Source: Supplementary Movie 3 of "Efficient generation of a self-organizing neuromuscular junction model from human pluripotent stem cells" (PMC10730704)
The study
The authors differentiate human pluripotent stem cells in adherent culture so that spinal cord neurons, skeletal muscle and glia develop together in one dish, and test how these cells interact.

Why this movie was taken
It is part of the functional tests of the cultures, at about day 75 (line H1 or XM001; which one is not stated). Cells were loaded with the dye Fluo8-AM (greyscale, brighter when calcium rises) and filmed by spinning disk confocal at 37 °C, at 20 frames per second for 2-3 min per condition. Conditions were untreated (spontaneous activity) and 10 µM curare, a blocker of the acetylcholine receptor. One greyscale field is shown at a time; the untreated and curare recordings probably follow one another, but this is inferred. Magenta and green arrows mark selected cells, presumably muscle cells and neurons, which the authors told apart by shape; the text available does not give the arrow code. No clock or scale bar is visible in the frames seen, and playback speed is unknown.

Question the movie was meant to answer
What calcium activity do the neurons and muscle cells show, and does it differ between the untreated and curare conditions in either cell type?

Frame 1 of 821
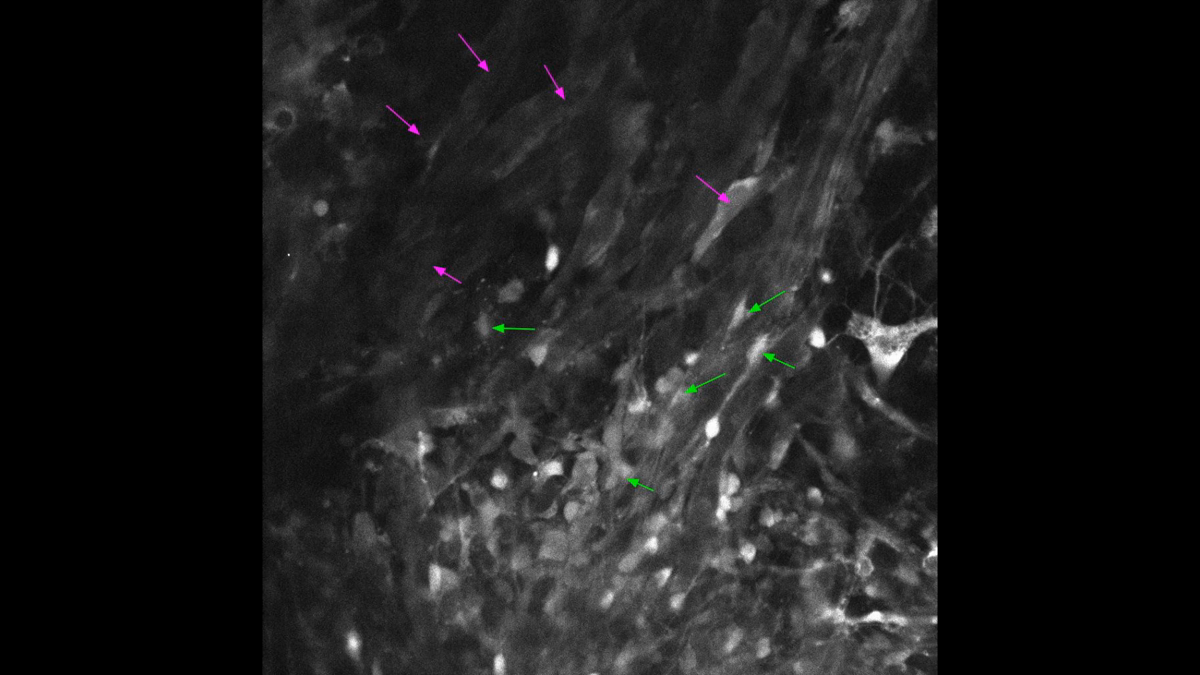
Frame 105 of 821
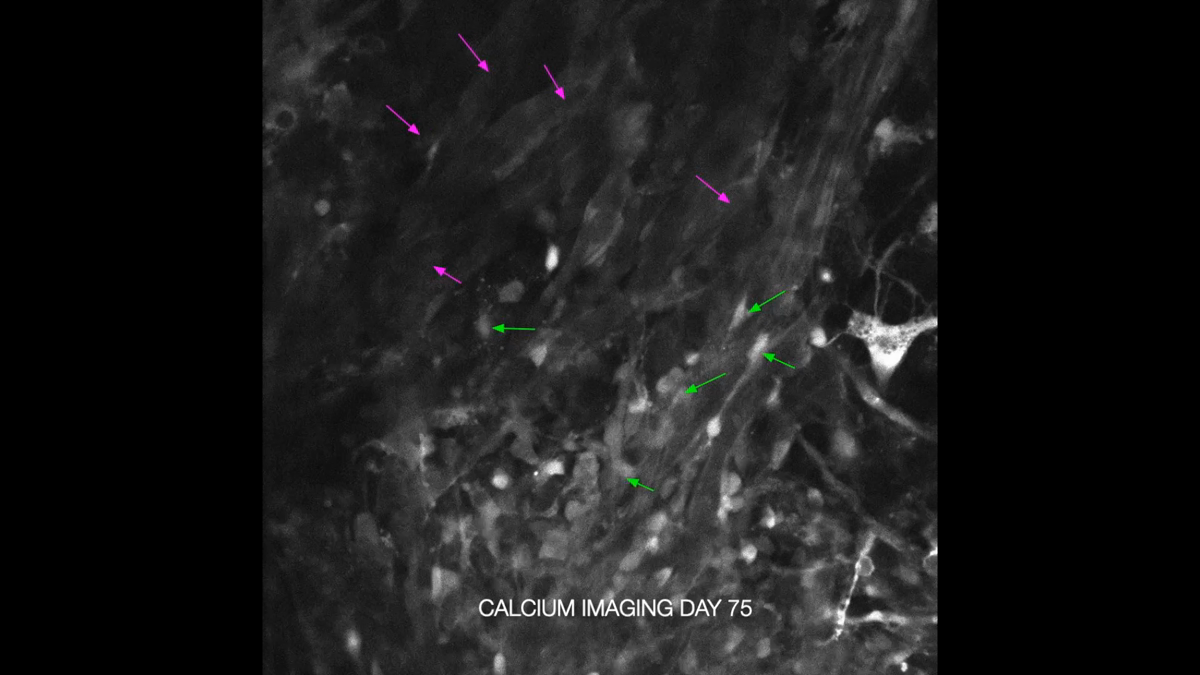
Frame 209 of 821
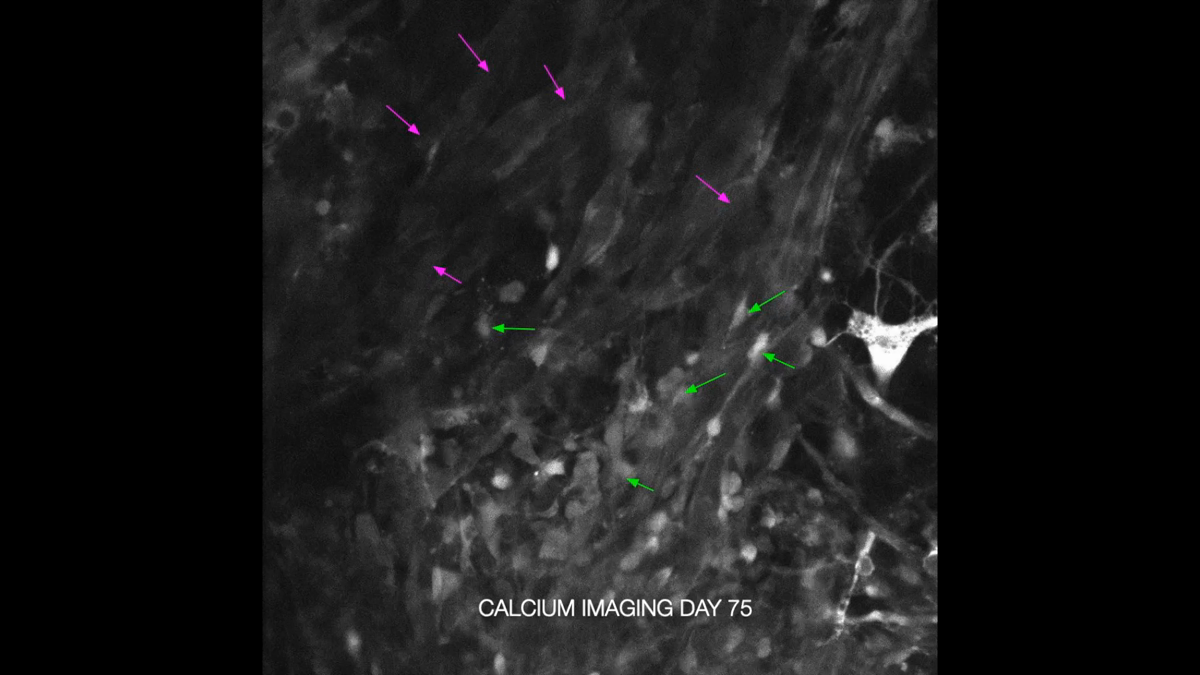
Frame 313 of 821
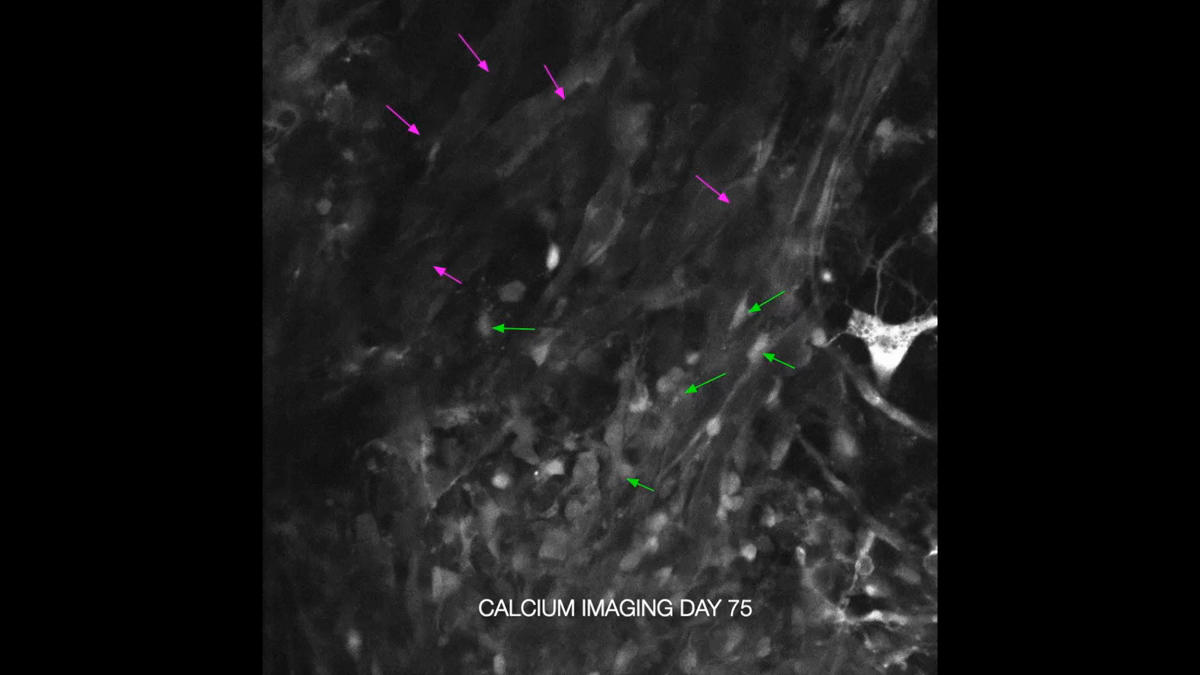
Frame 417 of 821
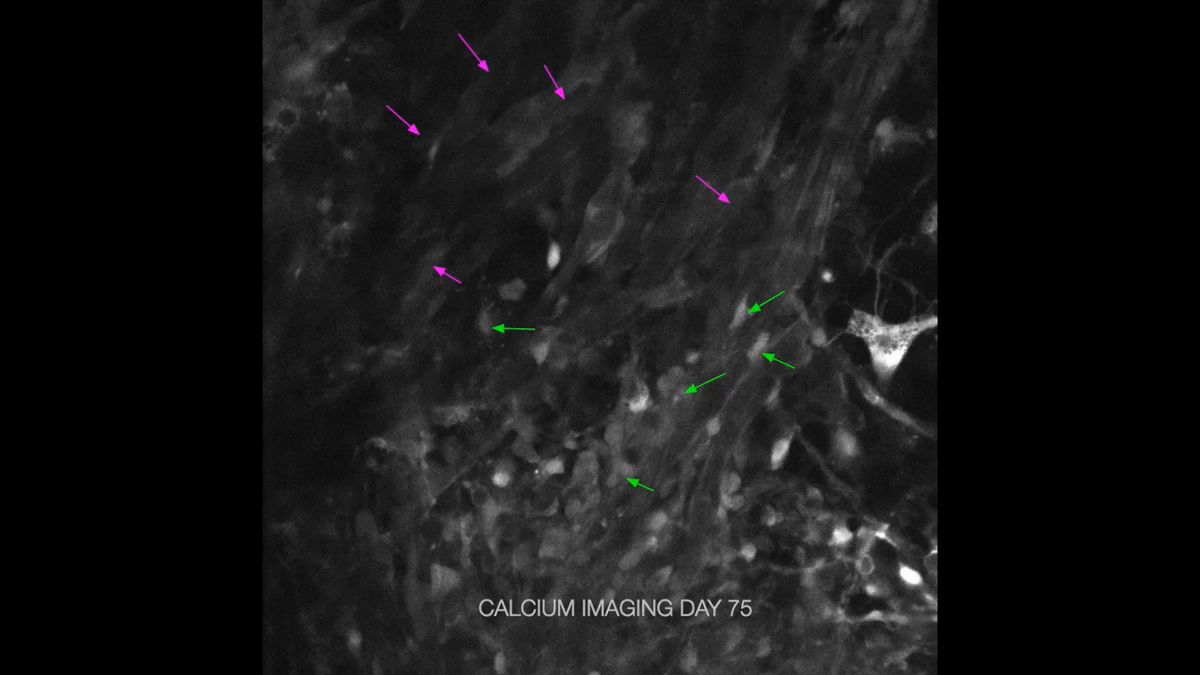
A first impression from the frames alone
A myotube's rhythm slows progressively, then abruptly resets to a fast burst. Event times in the notes (about 1, 11, 23, 47, 77, 109, 141, 175, 217, 261, 297, 343, 385, 401, 411, 423) give intervals that lengthen from about 10-12 frames to 30-35 and then about 36-46, before collapsing to 10-16. The far narrow cell also fires more at the start and end than in the middle, and the edge myotube stays bright for its first 15 or so frames. The summary's single 'every 30 to 40 frames' hides this. Inference: the recording opens in the tail of one motor burst, the drive adapts (slow potassium currents, synaptic depression), and a second burst starts near frame 385. This would be a slow cycle layered on the fast rhythm. Intrinsic muscle pacing or illumination onset could also give early fast firing.

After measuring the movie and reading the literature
Opening muscle burst is a video speed-up
A muscle cell that seems to fire fast, slow down and burst again is at first firing at its ordinary pace, because the published clip opens about three times too fast; the closing burst is probably the same effect, but that could not be checked directly.

One test is missing: the closing burst could not be compared with real time, because the paper's traces stop before it and the raw recording was not available. The Supplementary Information PDF was not opened.

The first reader saw a myotube fire fast, slow, then fire fast again, and proposed a motor rhythm that adapts and restarts. The displayed timing is real: intervals of 10, 12, 24, 30, 32, 32, 34, 42, 44, 36, 46, 42, 16, 10 and 12 frames, with large clean calcium rises. But each calcium event is also two to three times shorter at both ends of the clip than in the middle, and a separate myotube quickens at the same moments. A change of playback speed would do both.

Fig. 4a allows a direct test of the opening, as it plots these cells in seconds. The near myotube follows one trace. From frame 47 on, 7 of 7 peaks fit a steady 23 frames per second within 1.3 frames; before that the film runs about three times faster. The first intervals, 10-12 frames on screen, are about 1.4-1.6 s, like later ones. The time map from this cell predicts 9 of 10 peaks of the other myotube within 2 frames, mean error 0.97; constant speed gives 9.0, or 4.5 when matched loosely. So in 2 of 2 mapped myotubes the opening burst is a playback artefact.

The closing burst is inferred to be the same. Two of four myotubes quicken together, and slow change across the field rises at the end of both clips. Several measurements do not help. The other two myotubes do not quicken, though they fire near our sampling limit. Field brightness does not fall faster there. One mid-clip window is as high as the end. Assuming the opening ramp in mirror image, two closing intervals remain near 1.0 s, below the mid-clip 1.35-1.96 s. A small real quickening is therefore possible, and a third myotube's pause at frames 365-397 is unexplained. Early events expected in that myotube from its figure trace are also nearly absent in the kept frames.

Two brightfield movies of the paper show no such ramp where read. How the speed was changed is unknown.

What survives is ordinary: intervals lengthen mildly, from about 1.35 to 1.9 s, already visible in Fig. 4a. Slowing within bursts is known in spinal cord cultures (PMC7198714). Rates should not be read from Movie 3 by frame number; the raw recording would settle the end.

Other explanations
1. Adapting motor drive and a second burst (first reader). Opening: the authors' real-time traces show no fast start in 2 of 2 mapped myotubes; 0.02. Closing: two myotubes quicken together and corrected intervals remain slightly short; not excluded, 0.15.
2. Illumination onset or intrinsic muscle pacing. Could give an early effect only; figure traces show no early fast firing, and the paper reports muscle activity is lost in curare. 0.02.
3. The figure's clock, not the movie's, is distorted. Recording was at a fixed 20 frames/s; in the figure M1 event widths look alike throughout, in the movie they shrink at both ends. 0.02.
4. Decoding fault. Frames were kept evenly, no near-zero frame differences, and Movies 2 and 4 decode evenly. Dropped frames do limit the fast cells.
5. Bleaching or focus change. May explain part of the steep start of the curare clip (0.061 against 0.018); does not explain shorter intervals.

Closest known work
Nearest opened: PMC7198714, rodent spinal cord cultures with network bursts whose 3-20 Hz internal oscillation usually slows towards the burst end. Same: slowing within a burst. Differs: species, much faster rhythm, electrode recording, no muscle. Source, PMC10730704 (opened): same recording, contradicts the opening burst. PMC4672046 (opened): human stem-cell myotubes with neurons, spontaneous contraction, no slowing-and-reset in passages read. PMC8346474 (opened): human sensorimotor organoids, contractions blocked by curare, no such pattern in passages read. PMC6516829: abstract only. Left as new biology: nothing shown.

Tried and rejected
First ROI missed the myotube and followed the whole-field signal; discarded. Looped footage: late neuron flashes do not appear at the opening; rejected by inspection. Tile brightness slope as a clock: noisy in the untreated clip and no steeper at its end, so it does not support the closing speed-up. The faster fall in whole-frame mean at the clip end was not used because the title fades there. Event rates of the two fast myotubes: not raised, near the sampling limit. Even-numbered frames are not available. Constant-speed mapping failed. In the second-cell test one split event (229/233) was counted once.

